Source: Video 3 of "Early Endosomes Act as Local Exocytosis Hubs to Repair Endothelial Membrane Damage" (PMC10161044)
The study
The authors use a two-photon laser (820 nm) to make a small wound in the plasma membrane of cultured primary human umbilical vein endothelial cells (HUVEC), film the cells live by confocal microscopy, and test which internal membrane compartments take part in the repair.

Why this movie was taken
It is part of a survey of how different organelles behave when the membrane is injured. Cells were pulsed for 5 min with fluorescent transferrin (Transferrin-AF488, green), a cargo that loads early endosomes. FM4-64 (magenta) is a membrane-impermeable dye in the buffer; its entry into the cell reports an open wound. The medium is presumably calcium-containing buffer, though the caption does not say so. Single panel. The red triangle marks the wound region (the small white circle in the first frame is probably the irradiated spot); white arrows mark vesicles chosen by the authors. Frames are 1.98 s apart, with the printed clock running from -2 s to 55 s; time 0 is wounding. Scale bar 10 µm.

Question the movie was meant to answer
Does the transferrin signal change after a laser wound, and if so, when and where in the cell?

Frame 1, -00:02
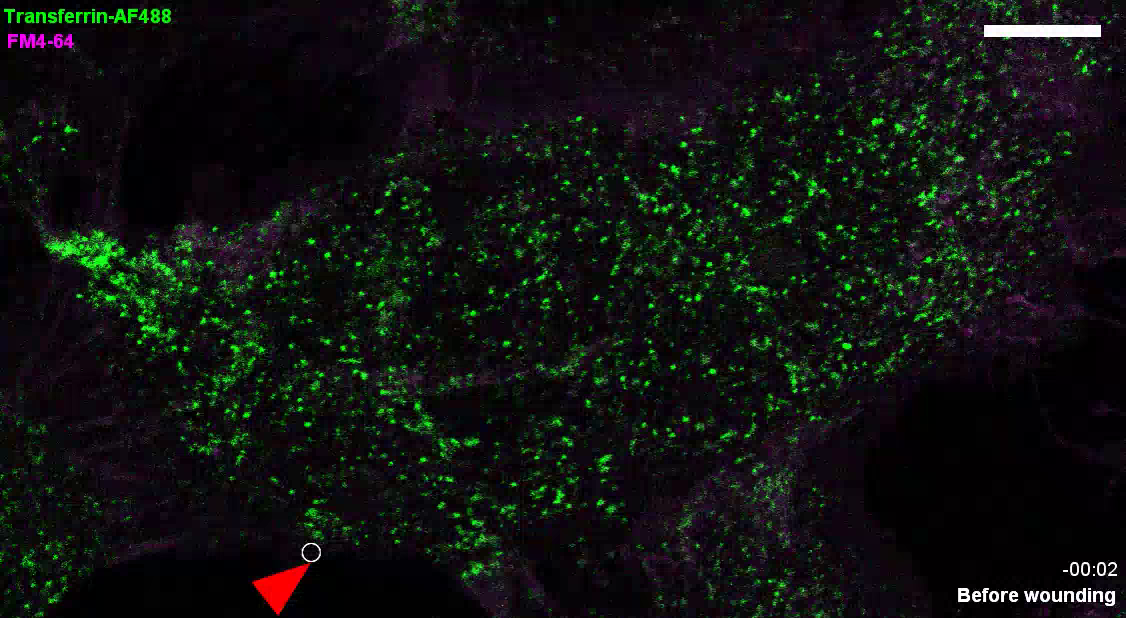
The system is a thin, spread endothelial cell whose plasma membrane keeps millimolar calcium outside and submicromolar calcium inside. Its transferrin receptors normally carry iron-loaded transferrin through clathrin-coated pits into early endosomes. Iron is released there as the lumen acidifies, and receptor and transferrin return to the surface within minutes. A 5-min pulse should therefore mark mostly early endosomes, perhaps with some recycling ones.

The laser will open a hole at the cell's free margin. Calcium is expected to rush in, and in other cells this drives vesicles to fuse with the plasma membrane. The test is whether transferrin-loaded endosomes respond. AF488 is fairly pH-insensitive, so losing a spot would suggest cargo release, rupture, movement out of focus or bleaching, rather than a simple pH change.

The cell is still intact. FM4-64 gives only a faint haze and thin edge lines, as expected for dye held in the outer membrane, with no bright internal filling. Hundreds of separate transferrin endosomes are scattered through the cytoplasm, and they crowd densely into one tapered end, possibly because the cell is thicker there or traffic converges. A small group lies just inside the target, so responsive endosomes are already within a few micrometres of the future wound.

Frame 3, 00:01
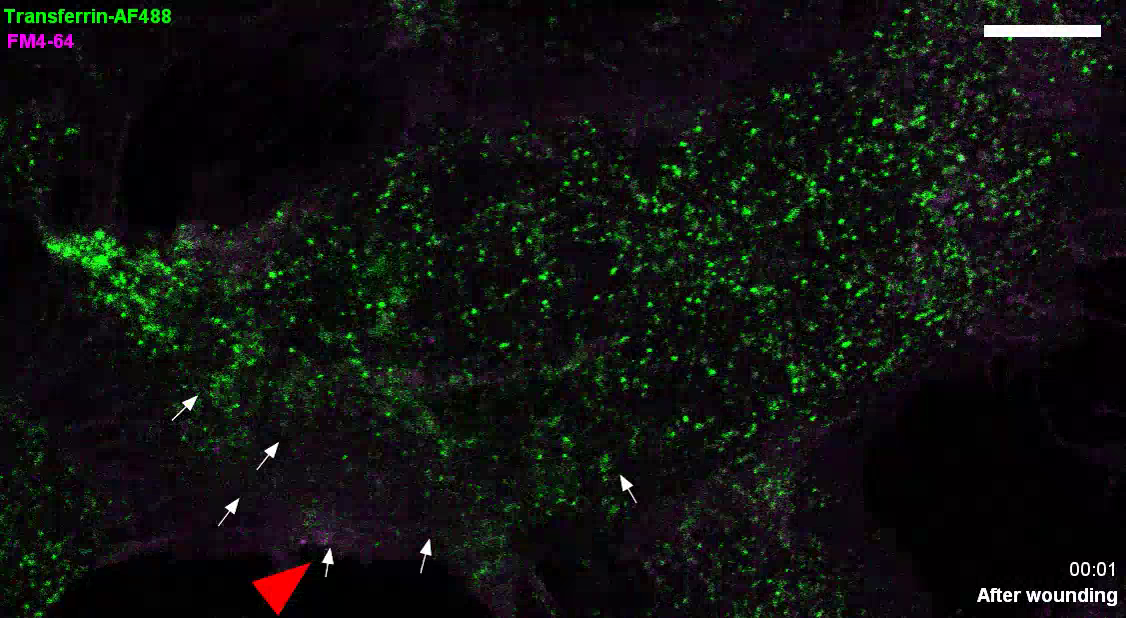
The wound has opened, and within one roughly 2-s frame interval the transferrin-loaded endosomes around it lose their punctate signal. About four-fifths or more vanish within 12 µm and about half at 12-15 µm, while the far side and the probable neighbouring cells keep nearly all of theirs. Some transferrin remains as haze: at 15-22 µm the puncta blur although the total signal hardly falls, as if cargo disperses before it leaves.

A loss graded with distance suggests a signal spreading from the wound, probably inflowing calcium triggering endosome fusion with the plasma membrane. Fusion could release iron-free transferrin outside and spread some along the surface. In a companion recording of another HUVEC, surface transferrin receptor lights up where early endosomes vanish, which supports fusion, though rupture is not excluded here. Motor transport is too slow to clear this area, and bleaching should stay close to the target.

FM4-64 has already about doubled at the injured margin and forms a fainter haze up to roughly 10 µm inward, so dye is probably reaching internal membranes through the hole. One small FM4-64 spot also appears about 20 µm away, where none was visible before.

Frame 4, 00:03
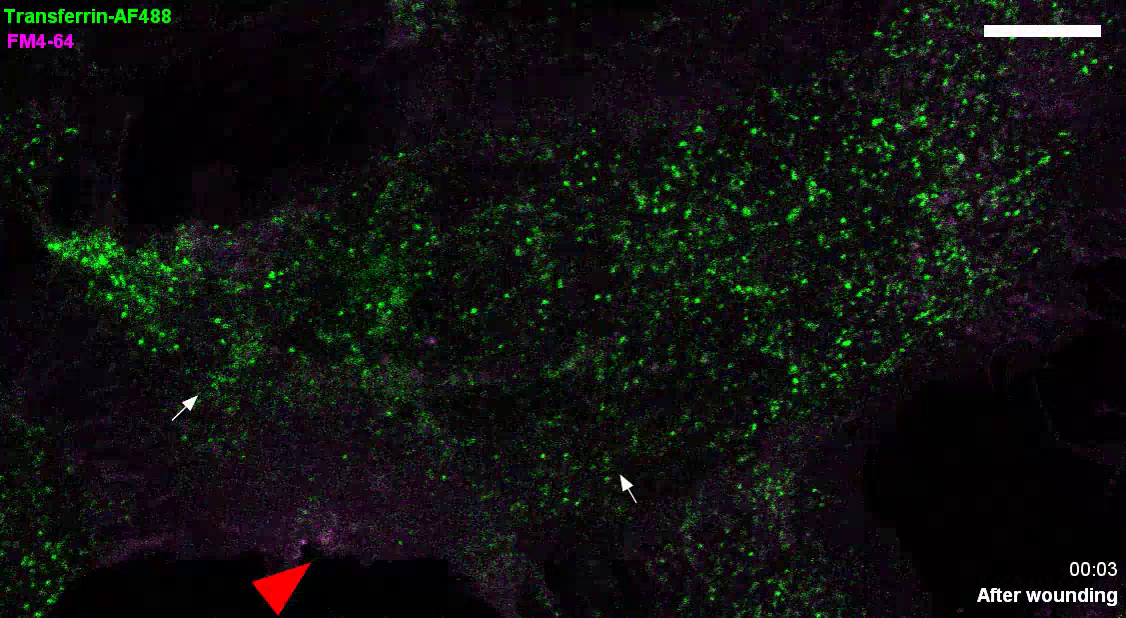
The endosome response is still spreading away from the wound. Few puncta were missing beyond 20 µm a moment ago, but now roughly four in ten are gone at 20-25 µm and three in ten at 25-35 µm. The packed tapered end has also loosened and dimmed. The far end and the probable neighbouring cells keep nearly all their endosomes, so a field-wide focus change or bleaching cannot explain it. The edge of partial loss advances about 10 µm in 2 s, which fits a travelling signal, probably calcium entering at the wound. Calcium release from the ER alone is less likely to be enough, because early endosomes in histamine-stimulated HUVEC from the same study do not vanish. Between the lost puncta a dispersed transferrin signal persists, as expected if cargo spreads after fusion.

FM4-64 is brightest in small patches flanking the notch, but a weaker haze now covers much of the wound-side lamella, to roughly 12 µm inward. The hole is probably still admitting dye. The zone of nearly complete endosome loss therefore roughly matches the dye-filled zone, while partial loss reaches well beyond it. That outer loss argues against direct laser damage as the whole cause, but endosome rupture cannot be excluded.

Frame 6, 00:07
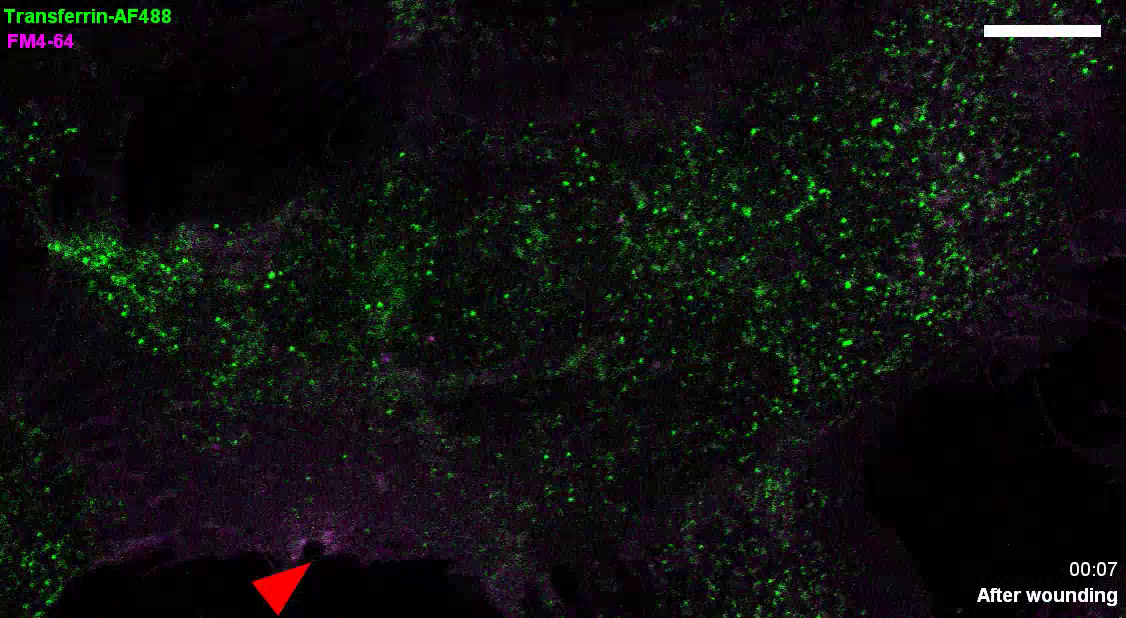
The endosome response has continued outward for a few more seconds and is now slowing. The wound-side cytoplasm is nearly empty of transferrin puncta; about three-quarters are gone at 15-20 µm and nearly half at 25-35 µm, against about a fifth in the probable neighbouring cells. Almost none of the endosomes that vanished at 3 s have returned, so this loss is lasting rather than a brief blur. Many survivors in the mid-cell, the tapered end and the far side hold almost the same positions. The diffuse transferrin signal near the wound-side border is weakening, as expected if released cargo disperses or washes away, though bleaching could contribute. The slowing may mean that calcium is falling below the fusion threshold at this distance, or that the responsive endosomes are used up.

FM4-64 now forms a brighter rim around a dark notch 1.5-2 µm wide, and its haze fills the wound-side lamella. Dye is probably still reaching internal membranes, so there is no sign yet of resealing. Another FM4-64 spot has grown 18 µm from the wound, and one appears about 39 µm away, far outside the haze. These could be internal compartments opening to the dye-containing medium, but nothing here identifies them.

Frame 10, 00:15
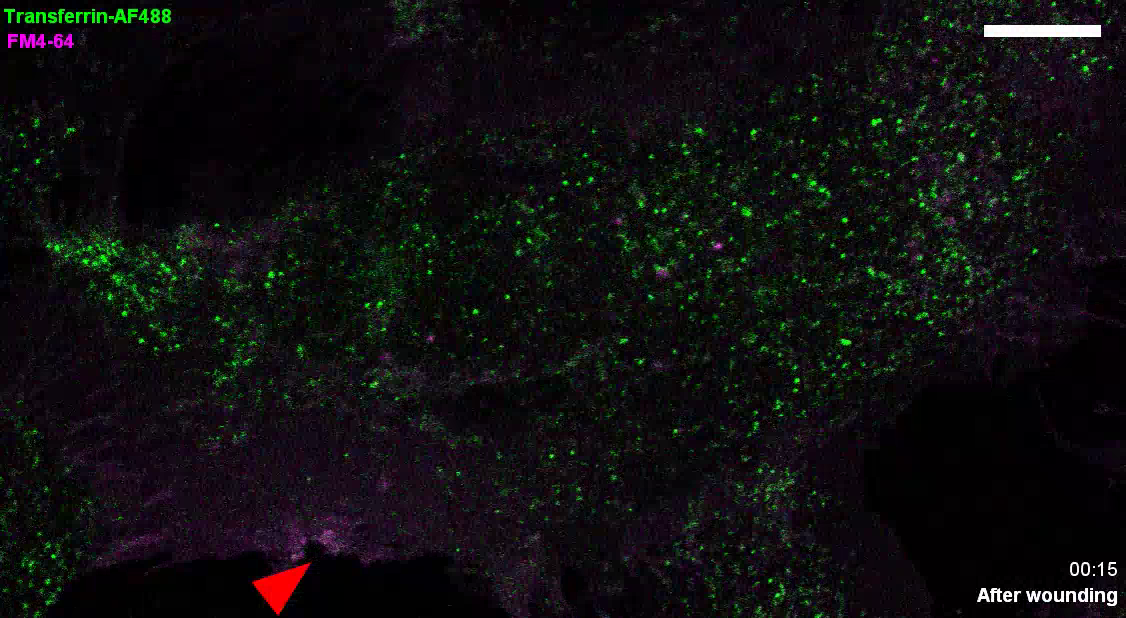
The endosome response has settled into a slow phase. The wound-side cytoplasm stays almost free of transferrin puncta, with no sign that endosomes from deeper in the cell are moving in to refill it. In the mid-cell and far side, the brightest endosomes barely move over 8 s, while fainter puncta and the haze between them gradually thin. This could be residual fusion as calcium declines, but gradual bleaching would look similar. The rapid, wound-centred loss remains the stronger evidence for triggered release.

FM4-64 still strengthens in the patch just inside the notch, whose bright area grows by about half, but the haze across the lamella reaches no deeper than at 7 s and the dark notch keeps its size. Dye is probably binding more internal membrane beside the hole, perhaps including vesicles gathering there, while wider entry slows; neither observation shows resealing.

Two bright FM4-64 spots have appeared within the last frame or two, about 40 µm from the wound, adding to the few that arose earlier and nearer to it. Each comes on abruptly and then stays put, with no trail of dye from the hole. They could be distant compartments opening to the medium by fusion, endocytosed dye or surface-bound material.

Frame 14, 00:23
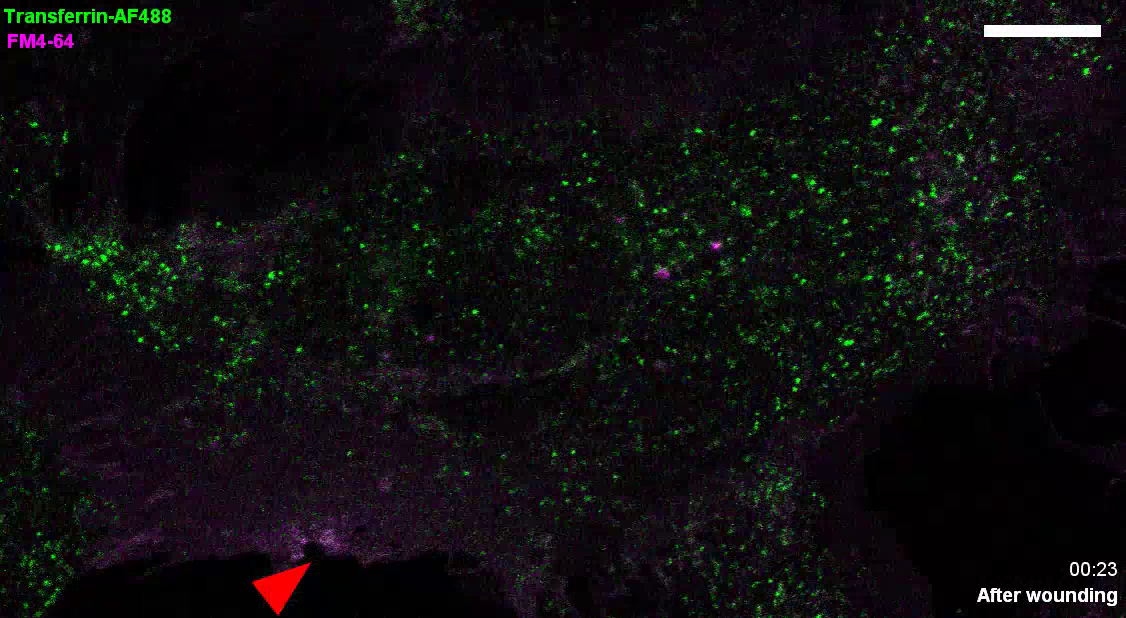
The wounded cell is now in a near-steady state: the burst of endosome loss is over, and no transferrin-loaded endosomes are visibly moving in to refill the wound-side cytoplasm. In the mid-cell and far side, the brightest endosomes keep their places for another 8 s. They are either tethered or between motor-driven runs, so long-range recruitment to the hole looks unlikely on this timescale.

Fainter puncta and haze continue to thin gradually, including in what is probably a neighbouring cell beside the wounded one. This makes bleaching or slight defocus a better explanation than the residual calcium-driven fusion I suggested earlier.

FM4-64 keeps its bright patch just inside the wound, with the weaker haze across the lamella, and gains only a few per cent without spreading inward. Dye entry is far slower than in the first seconds, as expected if the membrane is resealing, but nearby membranes could also be nearing saturation. The dark notch persists at the same size. The two mid-cell FM4-64 spots remain fixed and separate from transferrin puncta, so their origin is still unclear.

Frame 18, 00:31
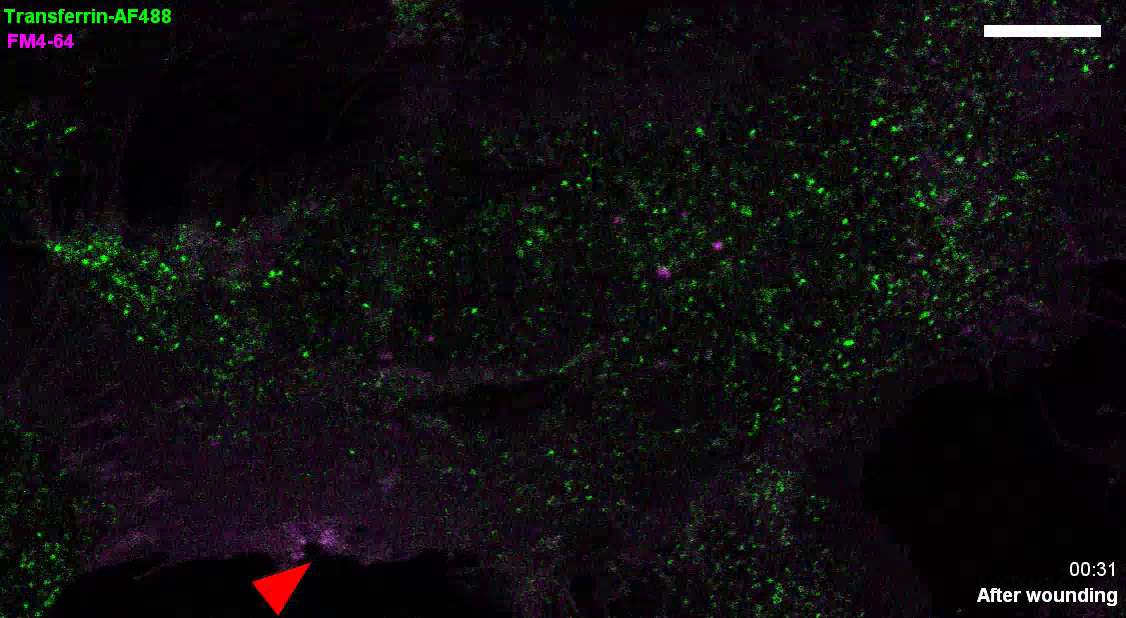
The wounded cell stays in its quiet phase, with no second round of endosome loss. The brightest transferrin-loaded endosomes in the mid-cell and far side can be followed in nearly the same places for another 8 s, while fainter ones flicker and dim slightly. These survivors receive the same imaging exposure, so their persistence shows that ordinary bleaching is far too slow to explain the loss around the wound in the first seconds. The wound-side cytoplasm is not visibly refilled, so neither endosome transport nor re-uptake of released transferrin restores the pool on this timescale.

FM4-64 does not spread inward, and the patch as a whole stays level, although its brightest flank beside the notch still gains a little. In other cells, failed repair usually gives a continuing rise in dye. Laser-wounded HUVEC typically reseal within about 30 s, judged by the end of FM4-64 influx (PMC11672324), so this near-plateau probably means that entry has slowed or stopped, although local saturation remains possible. The persistent dark notch does not settle this, because resealed membrane could line an indented margin.

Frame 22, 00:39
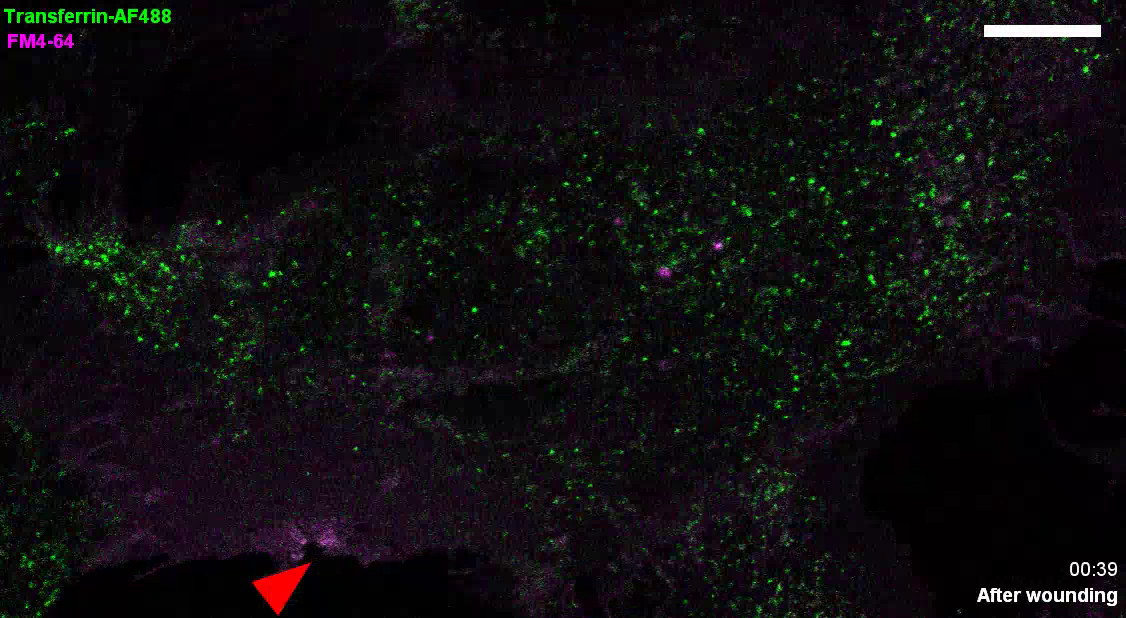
The wounded cell stays in its quiet phase, and this interval adds no new endosome response. The brightest transferrin-loaded endosomes in the mid-cell and far side can be followed in place for another 8 s. Fainter ones fade slightly or flicker without any wave directed from the wound, which fits bleaching or small focus changes better than continued fusion. The wound-side cytoplasm remains nearly empty, so the early loss is still not being replaced.

The survivors' stillness is notable, because early endosomes in other cells commonly make short microtubule-based runs. It is probably not caused by the wound: about nine in ten bright endosomes moved less than 0.3 µm between the two frames before injury, and the same holds between frames now. That single pre-wound interval cannot exclude a change in rarer, longer runs.

FM4-64 holds its patch just inside the wound, with only a few per cent of further gain and no inward spread. The longer near-plateau modestly strengthens the case that dye entry has largely stopped and the membrane has probably resealed, although saturation of nearby membranes is still possible.

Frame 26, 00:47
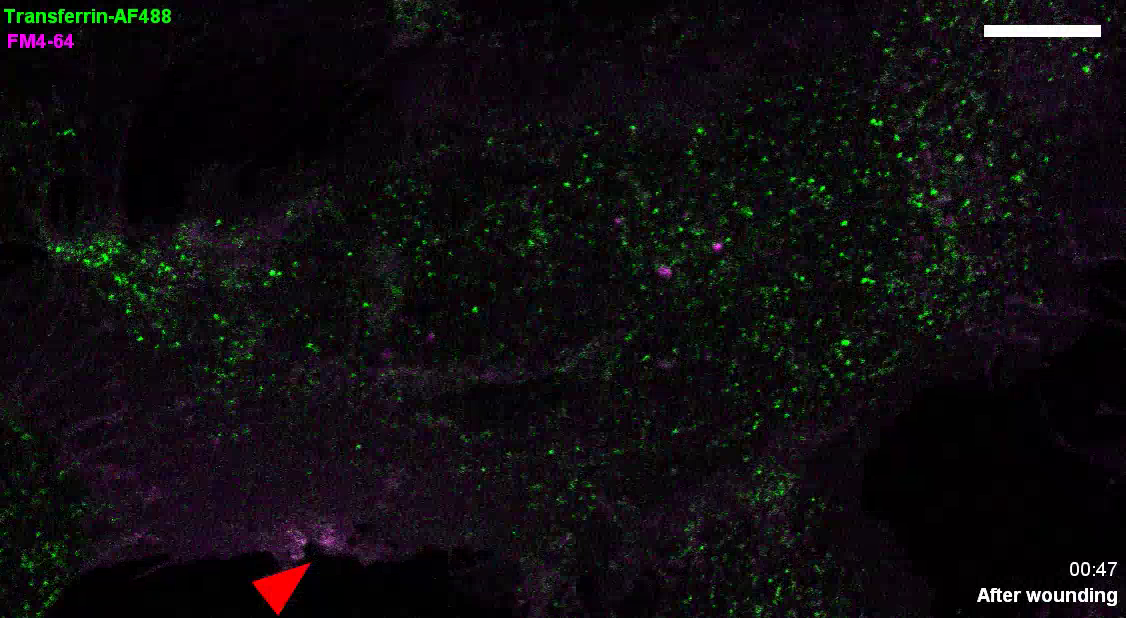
The wounded cell stays in its quiet phase, with no new endosome loss spreading from the wound and no refilling of the wound-side cytoplasm. Nearly 50 s after injury, the transferrin-loaded pool there is still missing, so surviving endosomes have not moved in to replace it. Fresh endocytosis could be under way unseen, because the label was given only as a pulse; in wounded HUVEC, clathrin-mediated endocytosis rises near the wound after about 30-40 s (PMC11672324). Most bright survivors in the mid-cell and far side keep their places, while the fainter ones dim a little across the whole cell and its neighbours, again fitting bleaching or slight defocus.

The survivors are not completely fixed: one small cluster on the far side rearranges over about a micrometre, separating into distinct endosomes and then drawing closer again. This looks like tethered jostling or brief motor-driven steps, without a bias toward the wound.

FM4-64 keeps its patch just inside the notch with little further gain and no inward spread, so dye entry has probably ended with resealing, although saturated local membranes would look the same.

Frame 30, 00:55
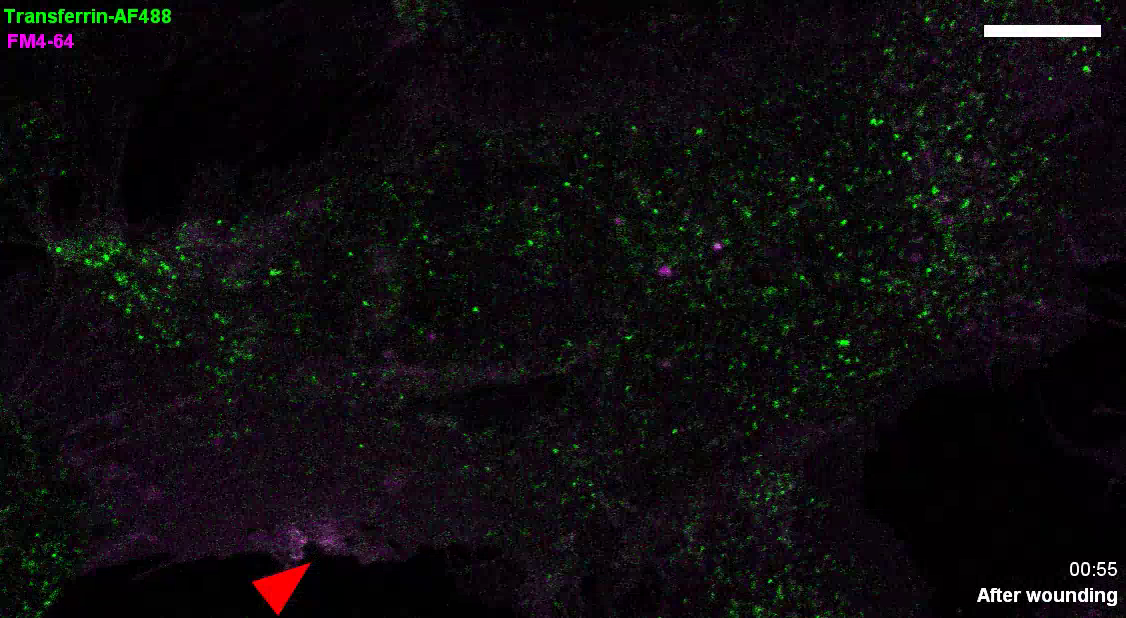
The wounded cell ends the movie in the same quiet state, with no late endosome response. The brightest transferrin-loaded endosomes in the mid-cell and far side hold their places, including the cluster that rearranged earlier. Fainter ones soften or dim across the cell and its neighbours, and FM4-64 dims slightly with them, as bleaching or slight defocus would produce. FM4-64 keeps its patch inside the notch without growing, so dye entry has probably stopped, though resealing is inferred rather than seen.

Over the whole minute, the transferrin signal does respond to wounding. Endosomes within about 12 µm of the hole mostly lose it within 2 s, a partial loss spreads to roughly 35 µm over the next few seconds, and the pool near the wound is not replaced by 55 s. This speed, the spread and the lasting local loss suit calcium-triggered fusion of endosomes with the plasma membrane, which would supply membrane for repair. A focus change is unlikely, because distant endosomes and the neighbouring cells were spared at the onset. Without a visible fusion event, a calcium signal or a calcium-free control, endosome rupture cannot be ruled out here.

